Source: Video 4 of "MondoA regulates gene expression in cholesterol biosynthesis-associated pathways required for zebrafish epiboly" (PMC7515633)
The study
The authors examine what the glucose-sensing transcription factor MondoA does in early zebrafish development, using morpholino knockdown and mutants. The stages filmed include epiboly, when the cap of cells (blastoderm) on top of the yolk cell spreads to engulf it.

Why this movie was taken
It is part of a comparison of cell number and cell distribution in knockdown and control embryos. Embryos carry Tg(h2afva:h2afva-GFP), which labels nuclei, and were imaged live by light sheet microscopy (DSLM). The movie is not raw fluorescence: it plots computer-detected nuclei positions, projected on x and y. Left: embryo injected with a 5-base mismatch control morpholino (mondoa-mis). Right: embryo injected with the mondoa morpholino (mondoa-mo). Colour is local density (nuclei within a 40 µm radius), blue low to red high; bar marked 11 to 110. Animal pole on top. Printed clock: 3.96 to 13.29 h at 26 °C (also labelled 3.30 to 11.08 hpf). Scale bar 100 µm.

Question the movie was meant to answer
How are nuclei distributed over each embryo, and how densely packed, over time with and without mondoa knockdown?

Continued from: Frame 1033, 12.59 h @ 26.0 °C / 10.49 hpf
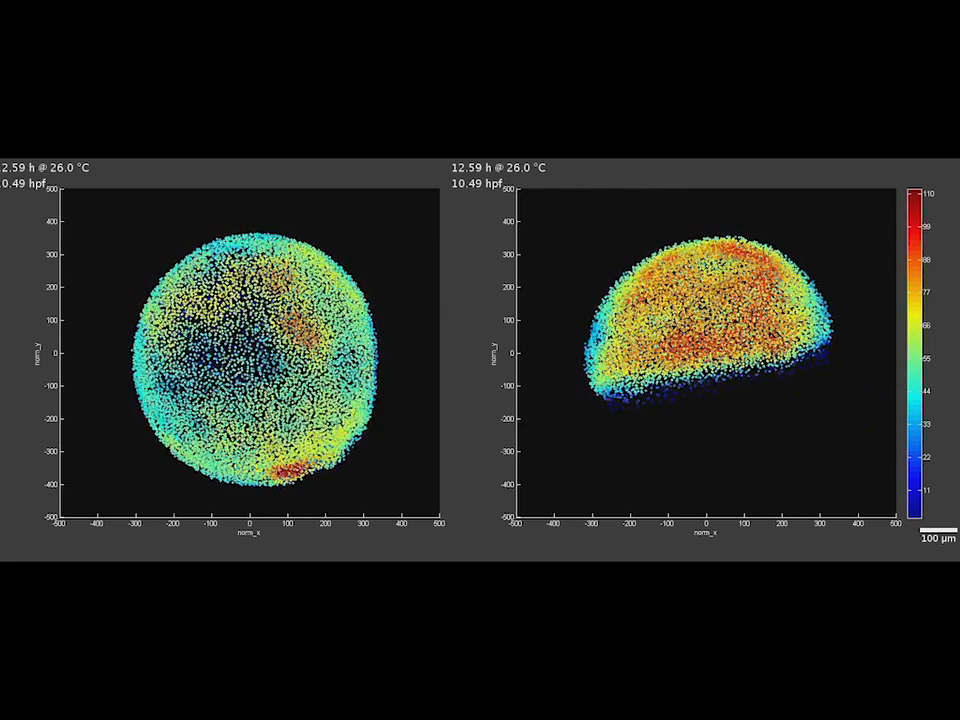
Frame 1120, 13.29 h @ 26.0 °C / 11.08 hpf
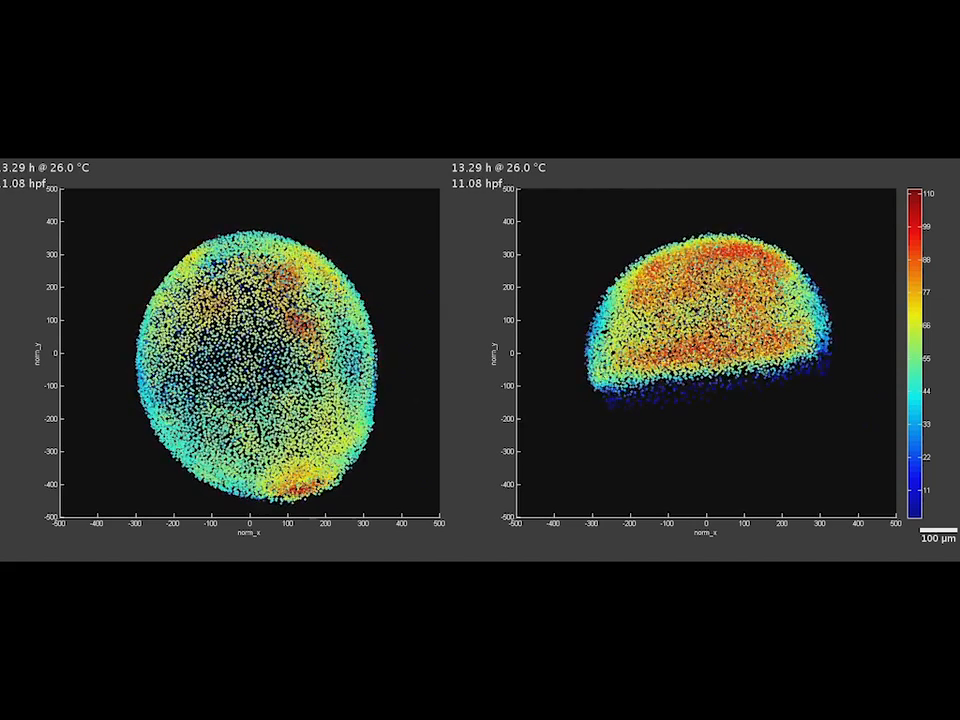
Control deep cells finish closing the blastopore and probably begin extending the body. The companion angular plot shows the last vegetal gap, roughly 100 µm wide, narrowing until it is almost gone. The embryo lengthens vegetally by about 45–50 µm without widening, and its dense closure-site patch travels outward with the bulging vegetal end, as expected of a forming tailbud. That patch loosens from about 95–110 to 85–100 neighbours at its peak, perhaps as cells spread or rearrange after closure, though flicker is considerable. Denser tissue of about 70–85 persists nearer the animal pole and the thin region partly fills, consistent with continuing convergence and division. The axis and somites cannot be resolved.

Knockdown cells still cover only about 60% of the embryo. Their animal pole rises only about 10 µm more, and the margin levels as one flank descends about 35 µm and the other recedes about 20 µm, so tilt or uneven movement is likelier than renewed epiboly. Most counts stay near 60–80, apart from brief flank drops that recover. The band of sparse leading nuclei fills in, but its vegetal front hardly moves, suggesting that deep-cell epiboly is arrested rather than merely slow. One knockdown embryo cannot establish the cause.

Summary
The zebrafish blastoderm multiplies by cleavage-like divisions and must then spread over the yolk, through deep-cell thinning and, from other work, pulling by the yolk syncytial and enveloping layers. At 3.30 hpf both embryos are loosely packed caps of about 10–20 neighbours. Local density rises in both by 6.27 hpf, mostly to about 38–48 in control and 48–61 in knockdown, most likely through division, while each cap covers slightly more than half the embryo.

The embryos then diverge. From about 7.5 hpf, control deep cells spread faster, draw level with the knockdown at about 62% coverage by 8.08 hpf, and cover about 93% by 9.52 hpf, thinning behind the margin. A vegetal opening of roughly 100 µm remains near 10.5 hpf and is almost shut by 11.08 hpf, beside a dense site that probably becomes the tailbud as the embryo lengthens. Knockdown cells crowd mostly to 60–80 by 8.08 hpf, stall at about 64% coverage around 9 hpf, and then slip back slightly.

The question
The movie answers the distribution question clearly for these two embryos, but only partly for MondoA in general. The 3.30 hpf frame shows similar, sparse animal caps. At 6.27 hpf knockdown nuclei are already denser, although coverage is similar (51% control, 54% knockdown). At 8.08 and 9.52 hpf most control nuclei have about 43–57 neighbours, denser in local zones, whereas most knockdown nuclei have about 60–80. At 11.08 hpf control nuclei surround the yolk with local dense patches, while knockdown nuclei remain in a dense cap over about 60% of the embryo. Total cell number is not shown, and high density need not mean more cells. One embryo per condition cannot exclude variability or morpholino side effects.

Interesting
Crowding precedes the stall: the knockdown is denser from about 4.3 hpf, although until about 8 hpf its cap covers as much of the embryo as the control's, or more. A cap that fails to thin would explain this, because neighbours counted in depth increase with thickness. In a companion bright-field movie, another morphant domes late and keeps a thick cap. In other work the deep layer normally thins from six to eight cell levels to two or three during gastrulation (PMC3744077). Confidence is moderate. Total nuclei, cap thickness and mitotic index in replicates and mutants would test this.

The arrest may be specific to deep cells. Sparse nuclei lead far in control at 8.08 hpf but in the knockdown appear late and barely advance. In a companion movie of another morphant, however, enveloping-layer nuclei do move well ahead of the stalled deep cells by about 10 hpf, and a tracked morphant margin cell internalizes and migrates animalward. Embryos lacking E-cadherin or cofilin 1 also uncouple deep cells from the enveloping layer (PMC3008747). Weak attachment between the layers is therefore a candidate, alongside a late yolk syncytial pull. Confidence is moderate for a mainly deep-cell arrest, low for its cause. Layer-specific labels, adhesion imaging, yolk microtubule and actomyosin imaging, and yolk-restricted MondoA rescue could locate the defect.

The knockdown cap rises about 90 µm at its animal pole after 8.08 hpf without widening, while its margin recedes less, so drift alone does not explain it. In the bright-field morphant the cap also rises late, with yolk bulging into it above a waist at the margin. Contraction of the margin above the stalled level might push yolk animalward. Confidence is low to moderate. Yolk landmarks, cell tracking and laser cuts at the margin would test this.

